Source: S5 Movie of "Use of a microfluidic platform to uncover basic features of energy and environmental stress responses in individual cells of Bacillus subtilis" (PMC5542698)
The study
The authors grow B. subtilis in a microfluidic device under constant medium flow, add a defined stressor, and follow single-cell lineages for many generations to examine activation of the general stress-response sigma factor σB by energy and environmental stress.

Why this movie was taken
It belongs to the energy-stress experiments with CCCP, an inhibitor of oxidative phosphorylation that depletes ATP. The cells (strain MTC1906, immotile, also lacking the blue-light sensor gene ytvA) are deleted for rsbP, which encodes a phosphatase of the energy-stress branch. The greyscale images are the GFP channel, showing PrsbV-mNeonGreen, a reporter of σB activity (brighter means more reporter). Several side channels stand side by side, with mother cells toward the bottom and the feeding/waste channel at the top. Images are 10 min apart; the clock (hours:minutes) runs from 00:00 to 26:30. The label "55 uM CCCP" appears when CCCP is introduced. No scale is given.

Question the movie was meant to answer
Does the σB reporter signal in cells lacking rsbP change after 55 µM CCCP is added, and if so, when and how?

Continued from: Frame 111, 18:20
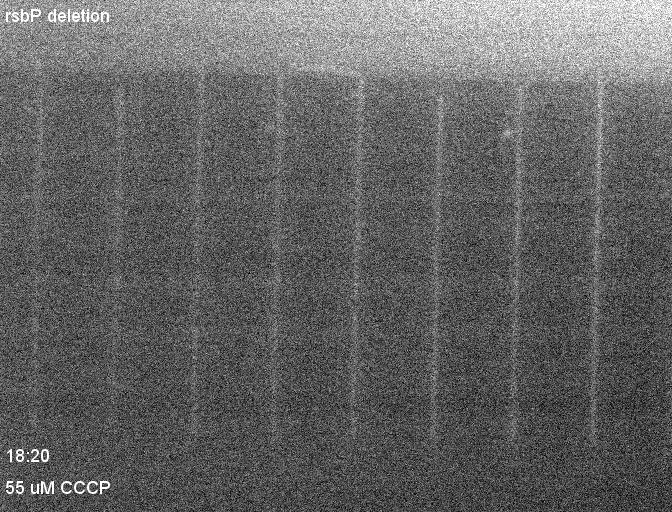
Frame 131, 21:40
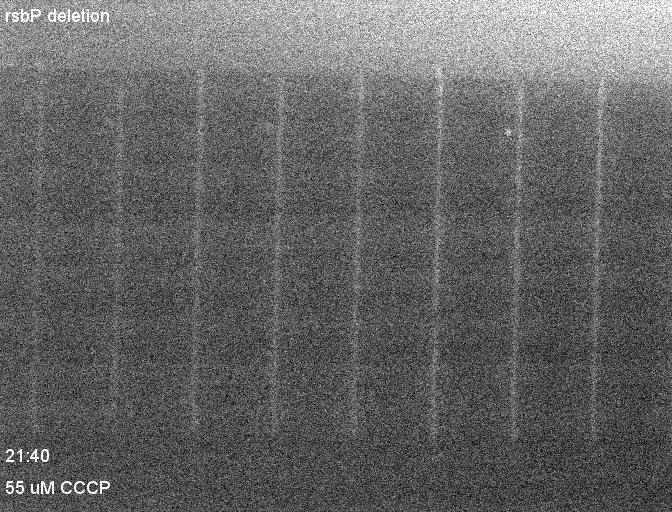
One lineage carries a much brighter cell or short chain from deep in its file to the mouth, while the others stay near basal σB more than 14 hours after the CCCP label. In the sixth file, a narrow segment becomes clear at 20:40, about a third of the way out from the closed end. It brightens over the next half hour, reaching nearly four times the brightness of the file at 21:10, lies about three quarters of the way out at 21:20, and is gone by 21:30. Unlike the earlier thick mass, it is no wider than the file, so stacking explains it poorly. A σB pulse in one cell and its daughters is plausible; in other work, pulses last about an hour (PMC10431680). A dying, autofluorescent cell could look similar.

Its distance from the closed end doubles about every half hour, as expected if growth of the cells behind it pushes it out. That speed takes it to the mouth by about 21:30, so expulsion explains its loss. This lineage was therefore growing well, which argues against severe ATP depletion. In the once-crowded eighth file, the remaining excess toward the mouth washes out by 19:40. One transient segment is not a shared CCCP response.

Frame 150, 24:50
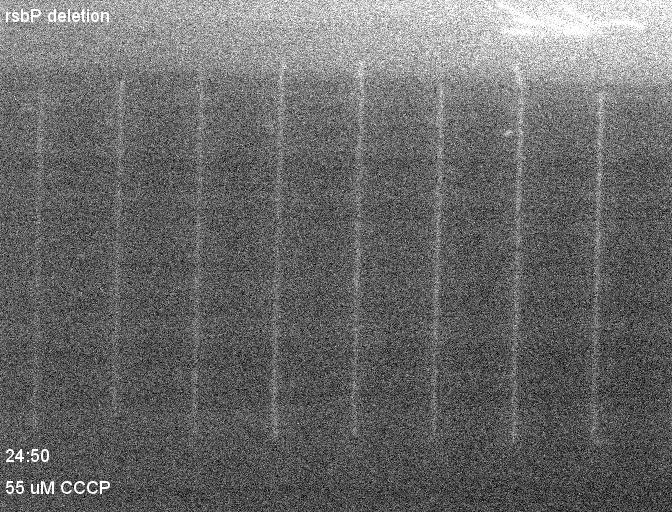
ΣB stays at its basal level in all eight ΔrsbP lineages more than 17 hours after the CCCP label. No segment like the bright one at 21:10 recurs in the sampled frames, which fits a rare event in one cell or chain better than delayed activation by CCCP.

Cells are instead gathering in the feeding channel. A long strand lies there by 22:10, with a short one at the seventh and eighth mouths; by 23:20 many strands cross and tangle, then thin out, leaving a bundle by 24:50. Their persistence against flow suggests chains caught or anchored nearby that grow and intermittently break away. Even lone strands look brighter than the files, so overlap is not the whole explanation. Higher PrsbV-mNeonGreen or autofluorescence is possible, but their origin and CCCP exposure history are unknown.

The lineages still turn over: the eighth file reaches out at 22:40 and lies inside its mouth by 24:50, while the seventh emerges by 24:20, consistent with continued growth.

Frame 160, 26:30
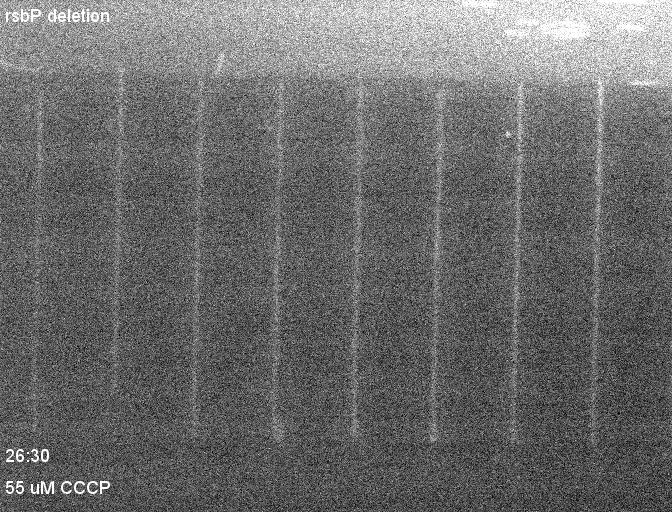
ΣB remains basal in nearly all cells of these ΔrsbP lineages when the movie ends, 19 hours after the CCCP label. The exception is one short segment in the fourth file, faint about halfway along at 25:20, farther out at 25:30, bright near the mouth at 25:40 and gone by 25:50. Its steady outward advance, doubling its distance from the closed end in just under half an hour, shows one cell or short chain brightening while growth behind it pushes it out. Expulsion explains the loss. This corrects my view that such events did not recur: rare stochastic σB pulses are plausible, though a dying cell remains possible. All files also end about a fifth brighter than earlier in the day, but the background brightens too, so this is probably optical.

The lineages keep shedding. The seventh sends a long chain toward the tangle at 25:20, and bent chains leave the first, sixth and eighth by 26:10, now in different directions, probably because the tangle disturbs flow. The tangle itself shrinks to shorter pieces. The files' texture now moves outward with a doubling time near 28 minutes, so growth may have slowed slightly since the hours after CCCP.

CCCP thus brings no strong or sustained σB response here. In the companion wild-type movie at the same dose, reporter more than triples within an hour, so loss of RsbP probably explains most of the difference.

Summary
In side channels, *B. subtilis* mother cells stay at the closed end while growth pushes descendants into the feeding channel. RsbW holds σB inactive and phosphorylates RsbV; in other work, RsbP dephosphorylates RsbV during energy stress, freeing σB to drive PrsbV (PMC3183031). Without RsbP, all files stayed barely above background from 00:00 to 07:10, creeping up by about 15%. After the CCCP label appeared at 07:20, they rose together by about 30% at 08:40–09:10, then settled near 15% by 09:40. The feeding channel's flash at 08:20 lasted one frame and was not cellular reporter. The eighth file thickened and brightened from about 14:00, filled nearly to its mouth by 15:00, collapsed to a bulb by 17:30 and was a single file again by 18:10. Single bright segments travelled out of the sixth file (20:40–21:20) and the fourth (25:20–25:40). No division was resolved, but the outward movement of faint texture fits doubling times of about 22 to 24 minutes for hours after CCCP and about 28 minutes near the end, so the lineages kept growing.

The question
There is no strong or sustained σB response. The wild-type movie at 55 µM CCCP rises visibly from 07:40, more than triples by 08:20, and pulses again near 10:00; the small shared rise here is about a ninth of that first gain. It could be a weak RsbP-independent response with similar timing, or optical drift: the vehicle movie rises by about 9% at the same time, and these files gain another fifth at the very end without any new stress. The movie therefore answers clearly that strong activation needs RsbP under these conditions, but cannot exclude a weak, brief remainder. One doubt remains about dose: the wild-type files appear to slow for the first hour after CCCP, whereas these show no clear slowing, so equal exposure is likely but not proven.

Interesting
First, the eighth file's wide mass (14:00–18:00) was nearly four times as wide as a normal file with about six times its signal, and the single file leaving it was 1.2 to 2 times as bright as its neighbour until it washed out by 19:40. Packed cells with a modest PrsbV rise would fit; its rounded end stage could instead be swollen, wall-damaged cells that lysed, and I am undecided. Phase contrast with membrane and cell-wall dyes would distinguish them, and no-CCCP controls would test whether CCCP contributes.

Second, the two bright segments brightened while growth carried them out, doubling their distance from the closed end in roughly half an hour. They could be rare RsbP-independent σB pulses, perhaps through RsbU, or dying cells. My confidence in pulses is moderate, because isolated brighter segments also appear in the wild-type and vehicle movies. A constitutive reporter and a death dye, in ΔrsbP, ΔrsbP ΔrsbU and ΔsigB cells, would test this.

Third, strands in the feeding channel (15:00, 22:10–24:50) outshine the files. Chained cells there may have higher PrsbV activity, but autofluorescence, overlap or channel glare could contribute; my confidence is low. Comparing them with ΔsigB or reporter-free strains, using a second constitutive colour, would separate these.

